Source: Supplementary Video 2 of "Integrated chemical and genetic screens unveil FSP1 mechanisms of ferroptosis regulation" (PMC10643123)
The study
The authors use mutagenesis and compound screens to study FSP1, an enzyme that protects cells from ferroptosis (death by iron-dependent lipid peroxidation), and small molecules directed against it. They work largely in Pfa1 cells, immortalised mouse embryonic fibroblasts in which the gene for another protective enzyme, Gpx4, can be deleted.

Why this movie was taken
It belongs to a set testing the compound viFSP1 on cells carrying FSP1 from different species. Here Pfa1 Gpx4-knockout cells stably express wild-type human FSP1. They were pretreated for 15 min with 0.5 µM liproxstatin-1 (Lip-1), a ferroptosis inhibitor; viFSP1 (10 µM final) was added to the dish after one image had been recorded. A companion movie shows the same cells with viFSP1 without Lip-1. Single greyscale panel from a Nanolive 3D Cell Explorer (label-free; brightness relates to refractive index), at 37 °C and 5% CO2. One frame every 5 min; printed clock (h:min) runs 00:00 to 06:30. Scale bar length not stated. Done once.

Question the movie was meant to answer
With Lip-1 present, do the shape, contents and survival of these cells change over about 6.5 h of viFSP1, and if so how and when?

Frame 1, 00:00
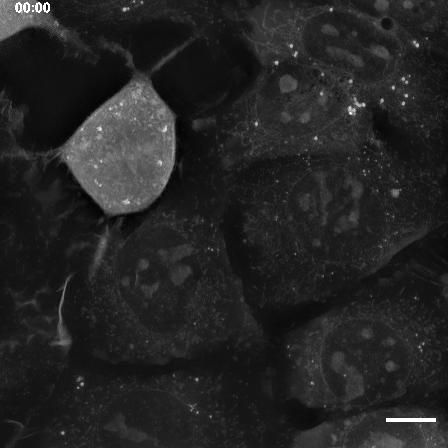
These fibroblasts lack Gpx4, the enzyme that normally reduces phospholipid hydroperoxides, so their membranes depend on human FSP1. From other work, FSP1 uses NAD(P)H to regenerate reduced ubiquinone and vitamin K, which trap lipid radicals before iron-driven peroxidation spreads. viFSP1 should remove that defence, but Lip-1, itself a radical trap, should substitute for it. The experiment therefore asks whether blocking FSP1 changes the cells when peroxidation is held back; any change that remains would point to incomplete protection or to an effect separate from lipid peroxidation.

This is the baseline, with Lip-1 present and viFSP1 not yet added. Most cells are alive by appearance: they are thinly spread and touch their neighbours, with smooth nuclear outlines, dense nucleoli, fine threads that are probably mitochondria, and small high-index granules, probably lipid droplets with some lysosomes. None shows the ballooning or emptied cytoplasm of ferroptotic rupture. One cell is contracted and dense, tethered by thin processes, with no nucleus or nucleoli discernible. It could be rounding for mitosis, retracting while migrating, or stressed; its sharp edge and retained contents argue against lysis. Because it precedes the drug, its shape cannot be blamed on viFSP1.

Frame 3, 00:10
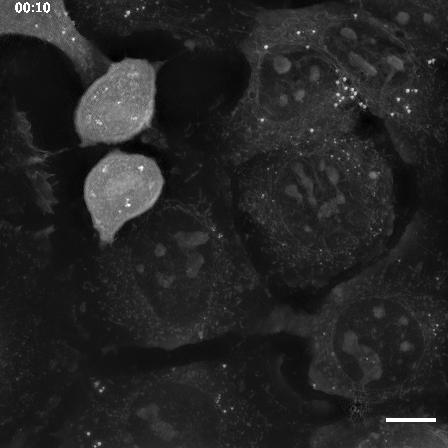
The dense cell was in mitosis and has now divided, which settles the earlier ambiguity: it had no discernible nucleus because its envelope had broken down, and mitosis, rather than stress, explains its shape. By 00:05 the spindle had pulled two sets of chromosomes, seen as paler bands, toward opposite poles while the cortex pinched in between them, presumably through a contractile actomyosin ring. By 00:10 two compact daughters lie apart, the lower one tapering along the line of the mother's former tether, probably a retraction fibre. A thin bridge could still join them, since final abscission usually comes later.

viFSP1 went in after the first image, so furrowing and cleavage proceeded in its presence. The cell was probably already committed to anaphase, however, so this shows only that there was no immediate block.

The large neighbouring cell has drawn in its margins, opening a gap around it, yet it keeps its nucleus and nucleoli. Ordinary motility, early rounding or a response to compound addition are all possible. No cell shows ballooning or lysis.

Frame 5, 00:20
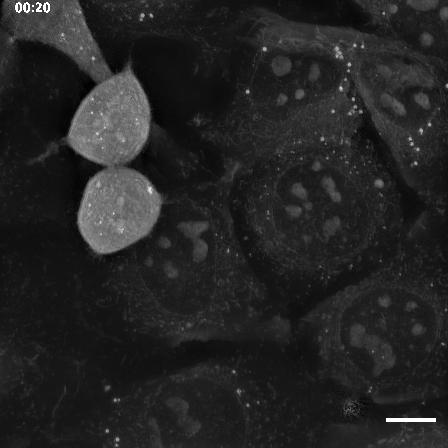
The two daughters are leaving mitosis and starting to rebuild interphase structure. The pale chromatin band seen in the lower daughter at 00:10 is no longer distinct, and by 00:20 small, faintly denser bodies lie inside both cells. These are probably nucleoli reforming as chromosomes decondense and rRNA transcription resumes, although no nuclear envelope can yet be resolved. By 00:15 the daughters had filled out and met at their facing poles, as cortical tension probably relaxed after furrowing; a midbody bridge could lie there, but it cannot be seen. The upper daughter then draws out pointed processes at its top and side, probably its first re-adhesion, while the lower one loses its tapered foot and stays round.

The large neighbour spreads back into part of the gap around it, and its nuclear rim becomes clearer while its elongated nucleoli grow more compact. This weakens early rounding as an explanation and fits a passing contraction, whether spontaneous or provoked by compound addition. About 20 min into viFSP1, no cell is ballooning or lysing.

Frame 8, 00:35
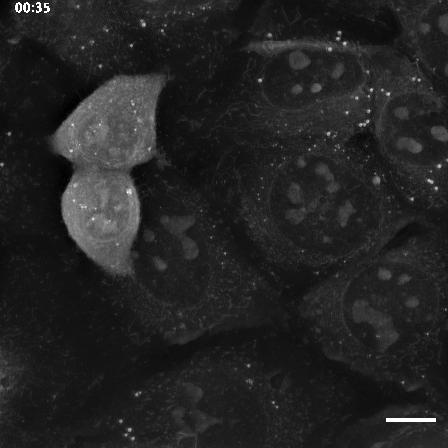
The daughters have re-entered interphase and are re-adhering, with FSP1 inhibitor present for roughly half an hour. Each now shows a curved nuclear rim enclosing denser bodies, which supports the earlier reading that nucleoli are reforming. In other cells the envelope reseals within minutes of anaphase, so the rim probably became visible as nuclear import swelled the nucleus and chromatin decondensed. The upper daughter widens its pointed processes into broad margins; the lower one, round at 00:20, sends a tip away from its sister and by 00:35 has broadened it into a foot. New integrin adhesions and actin-driven protrusion probably drive this. Their contact also widens, hiding any midbody.

The dense, tapered neighbour above loses its process between 00:25 and 00:35, leaving thin, granule-bearing cytoplasm there, so it probably retracted or flattened. The large cell keeps closing its gap, further favouring a passing contraction. No cell balloons or lyses, consistent with Lip-1 protection, though it is too early to credit it.

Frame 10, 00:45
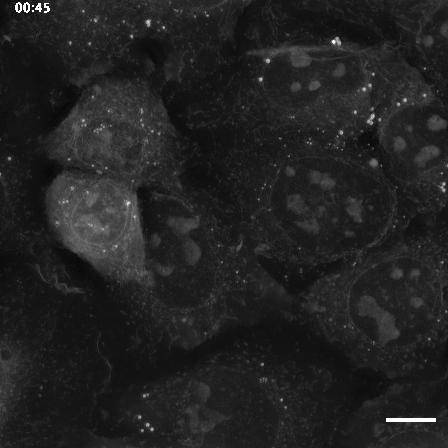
The daughters are flattening back into spread fibroblasts, the upper one roughly 10 min ahead of its sister. The upper daughter's compact body becomes a thinner sheet with broad, ragged margins, and its optical density falls steadily, by almost half between 00:30 and 00:45, without an abrupt drop. Leakage could also lower density, but its granules remain and fine threads, perhaps mitochondria, emerge as its edges advance, which favours spreading over lysis. The lower daughter also thins, but stays denser while it widens and extends its foot; its sharper nuclear rim and larger nucleolar bodies suggest continued nuclear rebuilding. A dark seam now separates the sisters, though a midbody bridge could still persist.

Curled ridges appear on thin cytoplasm beside the lower daughter and over a cell on the far side, the latter only at 00:40. These are probably actin-driven membrane ruffles. A gap widens beneath the large cell with many nucleoli while another at its side narrows, so its margins are remodelling, not uniformly retracting. No cell balloons or lyses; postmitotic spreading evidently proceeds with both compounds present.

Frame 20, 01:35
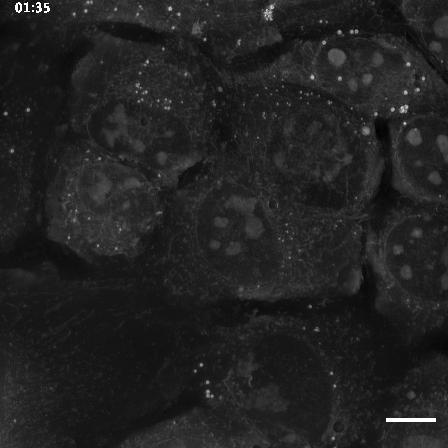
The daughters are completing their return to interphase, about 90 min into viFSP1. The lower sister draws in its foot and by 01:10 is spreading more evenly; by about then its density has come close to her sister's, with granules retained, extending the earlier case for flattening over leakage. Both nuclei widen and show irregular nucleolar masses, consistent with chromatin decondensation and nucleolar rebuilding.

The cell beside them closes the gap under the large cell by about 01:10, then advances a broad sheet, while a cleft opens on the large cell's other side. Contacts are being exchanged rather than lost. A ruffle at 00:55 is followed at 01:00 by a round, low-index vesicle in the same place, probably a macropinosome that swallowed medium.

The large cell's nucleoli and nuclear rim blur between 01:25 and 01:35, and its nucleus turns mottled with thread-like texture. This could be early prophase, with chromosomes condensing, a neighbour's cytoplasm sliding over it, or a focal shift. No cell balloons or lyses.

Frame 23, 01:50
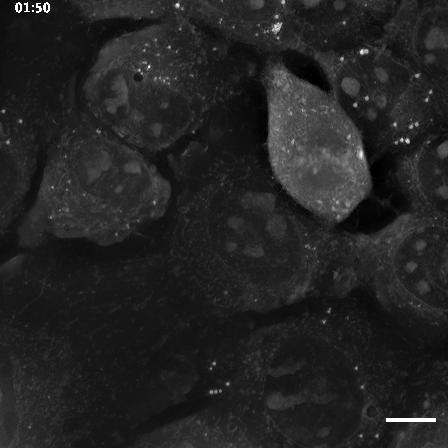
The large cell has entered mitosis with FSP1 inhibitor present, which favours early prophase over overlap or focus for the blurred nucleus at 01:35. By 01:40 its nuclear rim and nucleoli are no longer discernible, consistent with nucleolar disassembly and envelope breakdown, and its side pulls away from neighbours. Rounding is fastest from 01:40 to 01:45, when it becomes a dense, tapered body still tethered at its ends. In other cells, Cdk1 drives adhesion disassembly while RhoA-driven cortical actomyosin and osmotic pressure thicken the cell. By 01:50 a faint, paler band crosses it between two smooth, granule-poor zones, probably chromosomes congressing on a spindle that excludes organelles. No anaphase separation is evident.

Unlike the first division, this one began its visible entry about 90 min into treatment, so viFSP1 with Lip-1 does not prevent mitotic entry. The intact edge and retained granules argue against death. Meanwhile, the lower daughter pushes out new lobes, and no cell balloons or lyses.

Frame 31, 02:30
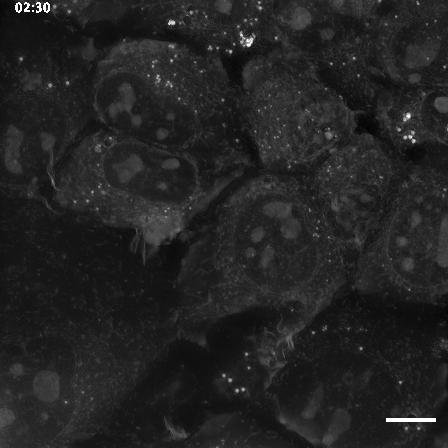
The large cell completes mitosis entirely in the presence of both compounds, a stronger test than the first division, which was already under way when viFSP1 was added. At 01:55 its chromosomes form a plate with finger-like projections along the spindle axis, probably trailing arms or early separation. By 02:00 the sets are well apart and a furrow has waisted the cell; by 02:05 there are two dense daughters, each with a curved chromatin band. Those bands fade by 02:10 as chromatin probably decondenses, and the daughters meet by 02:15. From 02:10 to 02:25 their density falls steeply as they flatten against neighbours, sooner after cleavage than in the first pair. Retained granules and continuous margins favour respreading over leakage; faint internal bodies at 02:30 may be reforming nucleoli.

The earlier daughters now have crisp nuclear rims and compact nucleoli. The upper one holds a low-index vacuole beside its nucleus until 02:25; by 02:30 it is gone. The lower one extends a ruffled lobe with fine spikes, probably filopodia or retraction fibres. No cell balloons or lyses, consistent with Lip-1 holding peroxidation in check.

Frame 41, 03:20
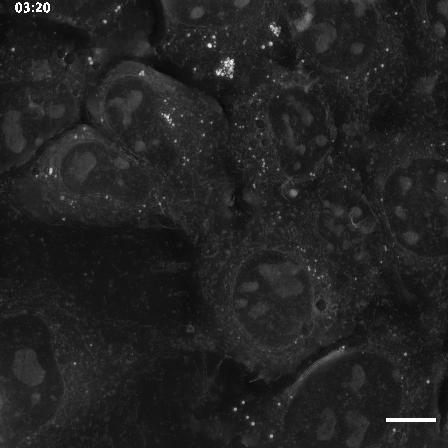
The second pair of daughters is rebuilding interphase nuclei with viFSP1 and Lip-1 present. The upper one shows a rim around nucleolar bodies by 02:45; by 03:20 its nucleoli are elongated and its sister contains several, supporting the earlier reading of the faint bodies. Both are now nearly as thin as their neighbours, with granules retained. A small, dense sphere stays at the upper daughter's edge near her sister. The mother already carried it before mitosis, it lay beside her chromosome plate and then at the furrow, and it passed whole to this daughter; so it is not the midbody of this division, but could be a large lipid droplet, a lysosome or an older midbody remnant.

The central cell throws up curled ruffles beside its nucleus at 03:05; two low-index vacuoles occupy that site at 03:10, and only one small one is evident by 03:20. This repeats the ruffle-to-vesicle sequence at 00:55, strengthening macropinocytosis, with shrinkage probably reflecting fluid loss or fusion.

In the first pair, the lower daughter withdraws its ruffled lobe by 02:40, then its gap with the central cell closes after 02:55. More than three hours in, ruffling and contact formation continue, and no cell balloons or lyses.

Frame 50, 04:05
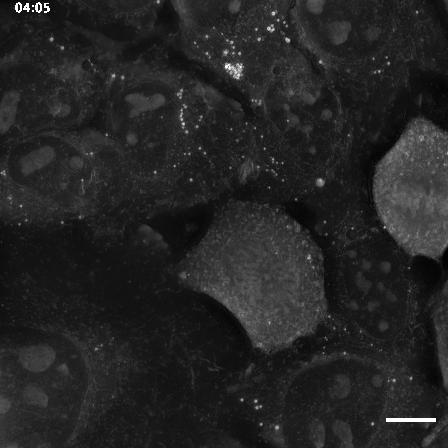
Two more fibroblasts enter mitosis about four hours into viFSP1 with Lip-1, so cell-cycle progression continues despite prolonged exposure. The central cell draws in its margin by 03:30 with its nucleus still intact; its nuclear rim fades by 03:50 and its nucleoli are gone by 04:00, consistent with envelope breakdown. Its neighbour beyond the second pair keeps distinct nucleoli at 03:40, blurs by 03:50 and is already dense, with its margins drawn in, by 03:55. At 04:05 a faint streaked band crosses it, probably chromosomes aligning, whereas the central cell remains mottled without a clear plate, probably in prometaphase. Both keep granules and sharp edges. Contraction to a dense body is not by itself proof of mitosis, because without Lip-1 (companion movie) dying cells also contract and become denser before they swell; but those keep a clear nucleus and nucleoli, whereas these lose theirs.

The first pair's upper sister spreads into space vacated by the central cell. In the second pair, the lower sister moves away by 03:50, while the dense sphere stays with the upper one, fitting an organelle or old midbody remnant inherited by one daughter. No cell visibly lyses.

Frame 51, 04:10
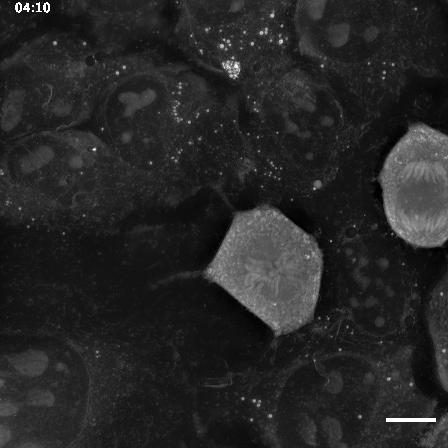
The neighbour beyond the second pair has entered anaphase, supporting the earlier reading of its streaked band as aligned chromosomes. Within 5 min that band becomes two opposed sets, with finger-like arms trailing into a smooth, granule-poor midzone. This geometry is expected when kinetochores lead toward the poles. From other work, satisfying the spindle checkpoint lets APC/C activate separase, which cleaves cohesin; so this spindle probably attached its chromosomes properly despite four hours of viFSP1 with Lip-1. No deep furrow is visible yet.

The central cell lags, but its mottled interior now resolves into splayed rods between smoother zones, probably condensed chromosomes congressing on a spindle in prometaphase. It becomes smaller in outline and denser, with straight edges strung between pointed corners and thin tethers. That fits cortical tension pulling against remaining adhesions, with the tethers probably retraction fibres.

Both keep granules and sharp boundaries, and neighbouring cells retain nucleoli. No cell balloons or lyses.

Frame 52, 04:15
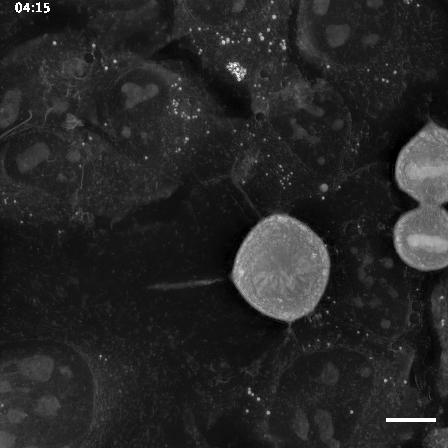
The neighbour beyond the second pair drives through late anaphase into cytokinesis within 5 min. Its chromosome sets move farther apart, and their trailing arms draw into two compact, dense bars. In other cells, spindle elongation and a final round of chromosome compaction do this, helping keep arms out of the cleavage plane. A deep furrow between the bars, presumably cut by RhoA-driven actomyosin, leaves a narrow neck joining the forming daughters, so abscission is not shown.

The central cell rounds further, losing its straight edges and pointed corners as cortical tension probably overcomes its remaining adhesions; thin, straight tethers, probably retraction fibres, mark its former spread. Its chromosome rods now gather into one fan, their arms spread to one side of a smooth centre, while granules crowd toward the cortex. This order fits a metaphase plate or an early anaphase set seen obliquely better than scattered prometaphase chromosomes, although no second set can be resolved.

A cleft opens between interphase neighbours nearby, but they keep nucleoli and granules. No cell balloons or lyses.

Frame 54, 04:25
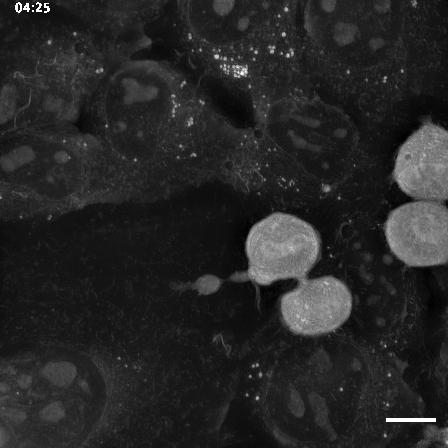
The central cell goes through anaphase and most of cytokinesis in 10 min, so the chromosome fan at 04:15 was at or close to anaphase onset. By 04:20 it is elongated and waisted, with one compact chromosome bar beyond a smooth midzone; the opposite set is not resolved, perhaps lying out of focus. By 04:25 a narrow, off-centre bridge still joins two dense daughters, so abscission is not shown. The upper one bulges at its base, and its formerly slender retraction fibre gains a thick root and a bulb. Cytoplasm is probably being pushed into it by cortical pressure or early respreading; the bulge is local and dense, unlike ferroptotic ballooning.

The neighbour's daughters lose their crisp chromosome bars by 04:20 and meet by 04:25, consistent with decondensation. A faint ring in the lower daughter may be a reforming nucleus. No cell visibly lyses after more than four hours of viFSP1 with Lip-1.

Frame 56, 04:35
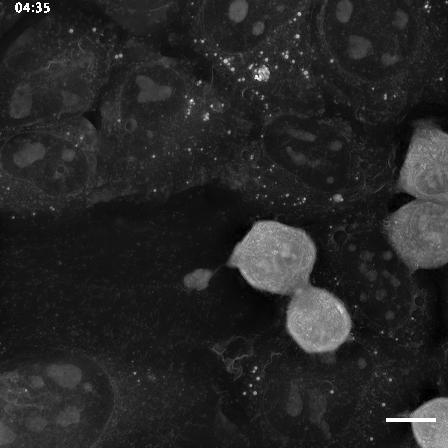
The central cell's daughters move from cleavage toward interphase, still with viFSP1 and Lip-1 present. By 04:30 the upper one has absorbed its basal bulge and rounded up, and its curved chromatin band has faded. The bulge was therefore brief, which favours a cortical pressure imbalance during cytokinesis over early respreading. By 04:35 that daughter turns angular and sends a point along the thin fibre to the detached-looking but still tethered bulb, so old retraction fibres may guide re-adhesion. Denser bodies inside it may be early nucleoli or remaining chromatin. The neck between the sisters fills out, so abscission remains unproven.

The neighbour's daughters, about 10 min ahead, now taper and become less dense; a rim encloses denser bodies in the upper one, indicating nuclear rebuilding. The cleft between interphase cells closes by 04:35, showing contacts can re-form. A dense, rounded cell enters at the field's edge, possibly mitotic, but its interior is unresolved. No cell visibly balloons or lyses.

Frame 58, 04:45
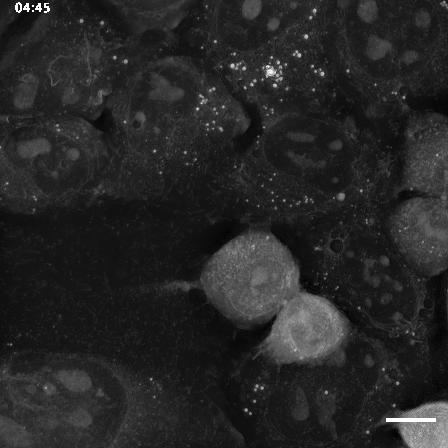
The central cell's daughters re-adhere and rebuild their nuclei about 25 min after anaphase, with viFSP1 and Lip-1 still present. By 04:40 the upper daughter's tethered bulb has become a tapered process with a thick root. By 04:45 most of it has merged into the cell, which has moved toward it and left a frayed thread beyond. This supports old retraction fibres guiding respreading. A dense dot in the neck at 04:40 is probably the midbody, though abscission remains unproven as the sisters press together.

The lower daughter stays round until 04:40, then sends out a spiked skirt; nuclear rims and nucleolar bodies appear in both sisters. Their density falls with granules retained and edges continuous, favouring spreading over leakage. The neighbour's daughters also keep thinning.

The interphase contact that closed at 04:35 separates again as one cell retracts a blunt margin, so adhesion there is fluctuating. Ruffles rise over another cell by 04:45. No cell visibly balloons or lyses.

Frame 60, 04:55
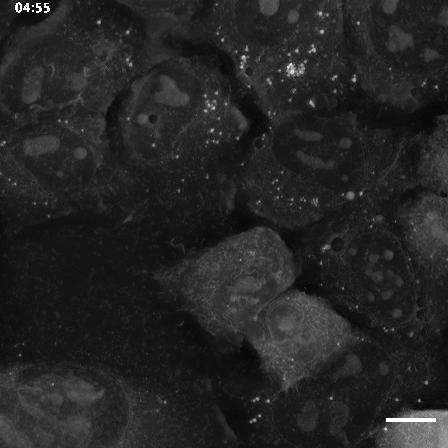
The central cell's daughters keep flattening, with viFSP1 and Lip-1 still present. Density falls further by 04:50, as the upper sister absorbs its remaining thread and broadens along that path; by 04:55 the lower one drives out a pointed, spiked margin. Both spread mainly away from each other, so their nuclei end up near the shared border, probably because new adhesions pull the cytoplasm outward. Nucleolar bodies enlarge, and fine threads, probably mitochondria, emerge as the cells thin. This organised interior favours spreading over leakage. A dot at the border could be the midbody; abscission remains unproven.

The fibroblast with one large, lobed nucleolus, which is the first pair's upper daughter, draws in its margins, opening a cleft on its other side by 04:50, then around much of it by 04:55. Its nucleus stays intact, so this could be retraction or early mitotic rounding.

Low-index vesicles appear at 04:50 where the many-nucleolus cell, probably the second pair's lower daughter, had a ruffled edge, and are smaller by 04:55, again fitting macropinocytosis. Yet a larger vacuole on that cell's other side has persisted since about 04:10; in macrophages, macropinosomes lose most of their volume in about 10 min [PMC9203271]. No cell visibly lyses.

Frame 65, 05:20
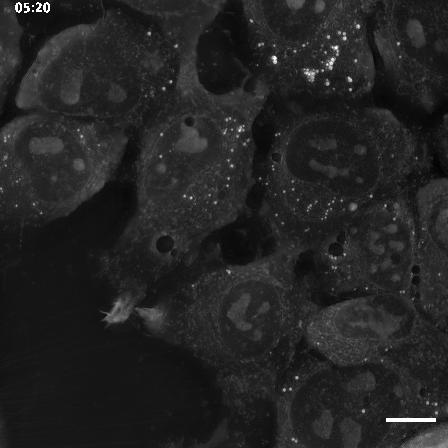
A large fibroblast at the field's edge is probably entering mitosis, still with viFSP1 and Lip-1 present. Its nucleoli dissolve into a mottled nucleus by 05:05, its thin sheet withdraws by 05:10 to bare the substrate, and by 05:15 it is a compact, dense body that then leaves view. Chromosomes are not resolved, and dense contraction alone would not tell mitosis from early ferroptosis, since cells without Lip-1 (companion movie) also become dense before they swell. Those cells keep their nucleoli, however, so the nucleolar loss here favours mitosis.

Neighbours react along the exposed edge, perhaps because they lost contact or tension. The first pair's upper daughter, with the large, lobed nucleolus, keeps its nucleus and sends down a broad sheet, so its earlier drawing-in was retraction, not mitotic rounding. The sheet's ruffled tip collapses into a spiked tuft by 05:20, next to a protrusion from the central cell's upper daughter. That daughter retracts briefly at 05:10, then spreads again; its nucleolar bodies merge into a larger curved mass within a sharp nuclear rim. Her sister stays denser and narrows into a lens shape. No cell visibly lyses.

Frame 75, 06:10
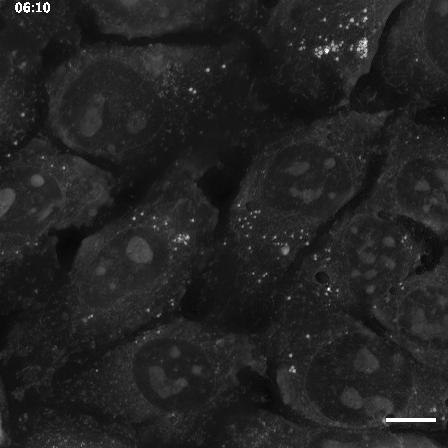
Fibroblasts close the bare space by crawling into it, about six hours into viFSP1 with Lip-1. The first pair's upper daughter, with the large nucleolus, leads downward while a tapered rear process stays anchored until 05:40; by 05:45 the process has been drawn in, so rear adhesions probably released as actomyosin contracted. Its vacuoles vanish in turn, and its lobed nucleolus rounds up, perhaps as fused nucleolar material relaxed under surface tension.

The central cell's upper daughter also advances, ruffling along its front by 05:30, and from the far side of the gap another cell sends in a ruffled tip and then thin cytoplasm from about 05:25. The central cell's other daughter lengthens away and her nucleus leaves view by about 05:50; a cytoplasmic strand between the sisters thins by 05:45, then is no longer evident by 06:10. It could be a persistent midbody bridge or an adherent tail, so abscission is likely but unproven.

Behind them, the first pair's lower daughter, with two main nucleoli, spreads thin cytoplasm into vacated ground. The second pair's upper daughter carries its dense sphere along. Nuclei and granules persist in the cells that stay in view and none visibly lyses, consistent with Lip-1 protection.

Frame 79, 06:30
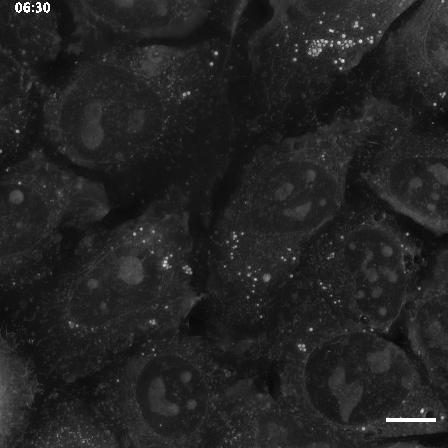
The population ends the recording alive and still remodelling, six and a half hours into viFSP1 with Lip-1. A dense cell re-enters where the large rounded fibroblast left, and after 06:20 broadens with a fringe of fine spikes. It is probably a postmitotic daughter respreading, which would support mitosis there, but division was out of view.

The second pair's upper daughter moves downward with its dense sphere and fans out its opposite margin by 06:30. The cell with the large nucleolus closes one gap, while its tuft at another collapses by 06:30. Below the many-nucleolus cell, two touching nucleoli join by 06:25 into one wedge, consistent with liquid-like fusion. The many-nucleolus cell's round vacuole disappears by 06:15, after about two hours.

Four divisions finished cleavage in view, and no cell visibly lysed. In the companion movie without Lip-1, cells contract from about 02:45, then swell and dilute while their nuclei stay visible, and no cell divides in view. That contrast fits protection by Lip-1, although the companion culture is much sparser, each condition was filmed once, and FSP1 inhibition and lipid peroxidation are not measured here.

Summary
These fibroblasts lack Gpx4 and rely on FSP1, which in other work regenerates radical-trapping quinones, to stop lipid peroxidation. With viFSP1 present, Lip-1 should trap the radicals instead. The cells in view stayed intact for 6.5 h, crawling, ruffling and dividing. The cell already in mitosis at 00:00, before viFSP1, divided by 00:10; its daughters had largely flattened by about 01:10. The large cell rounded at 01:35–01:45, was in anaphase with a furrow at 02:00 and cleaved by 02:05. Two more entered mitosis around 03:30–04:05: the neighbour furrowed at 04:15, and the central cell was cleaving by 04:25. Mitotic cells became dense, presumably through cortical tension and reduced adhesion, and regained nuclear rims and nucleoli as they spread. From 05:20 to 06:10, interphase cells, including one daughter each of the first and central divisions, crawled into ground bared by another rounding cell. Contacts opened and closed throughout. Density alone does not separate mitosis from death: in the companion movie without Lip-1, cells also contract and become dense, but keep their nuclei and then swell and dilute. Here four dense cells cleaved in view, and their daughters spread again or were spreading when last seen.

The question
The movie clearly answers the survival question for cells in view: none ballooned or lysed, from 00:00 (before viFSP1) to 06:30. Shape changed repeatedly, but through mitosis, spreading and migration (01:35–02:30, 03:30–04:55, 05:20–06:10), with no shared onset after compound addition. Nuclei and nucleoli persisted or returned after division. High-index granules, counted across the field, stayed at about 100–140 without a sustained rise, though cells move through the field. Low-index vacuoles came and went, lasting from minutes to about two hours. In the companion movie, the clearest cell contracts to a dense, rounded body from about 02:45 to 03:30, then swells by roughly half in outline between 03:45 and 05:45 while its density nearly halves; by 06:30 the cells in view are rounded, several of them swollen. The contrast fits protection by Lip-1, but answers causation only partly: each condition was filmed once, the companion culture is much sparser (about a third of the field covered at the start, against more than four-fifths here), and there is no vehicle control. Peroxidation and FSP1 activity were not measured, and cells leaving view were not followed.

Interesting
First, ruffles gave way to low-index vesicles at the same sites (00:55–01:00, 03:05–03:20, 04:45–04:55). This is probably macropinocytosis; I am fairly confident. One vacuole, however, persisted from about 04:10 to 06:10, whereas macrophage macropinosomes lose most of their volume in about 10 min [PMC9203271], so some vacuoles may be something else or may mature slowly. Fluorescent dextran uptake with and without EIPA would test it, and vehicle controls would show whether the compounds matter.

Second, a dense sphere followed through the large cell's mitosis was in the mother beforehand, lay at the furrow at 02:00, passed whole to one daughter and travelled with it to 06:30. It therefore cannot be the midbody of her division; it could be an older remnant, a droplet or a lysosome. Identity is uncertain. MKLP1, BODIPY and LAMP1 labelling with continuous tracking would discriminate.

Third, nucleolar bodies merged and rounded (about 05:20–06:25), suggesting liquid-like coalescence. Confidence is moderate because focus, nuclear rotation and overlying vesicles can mimic fusion. Fluorescent NPM1 with three-dimensional imaging and photobleaching would test this.

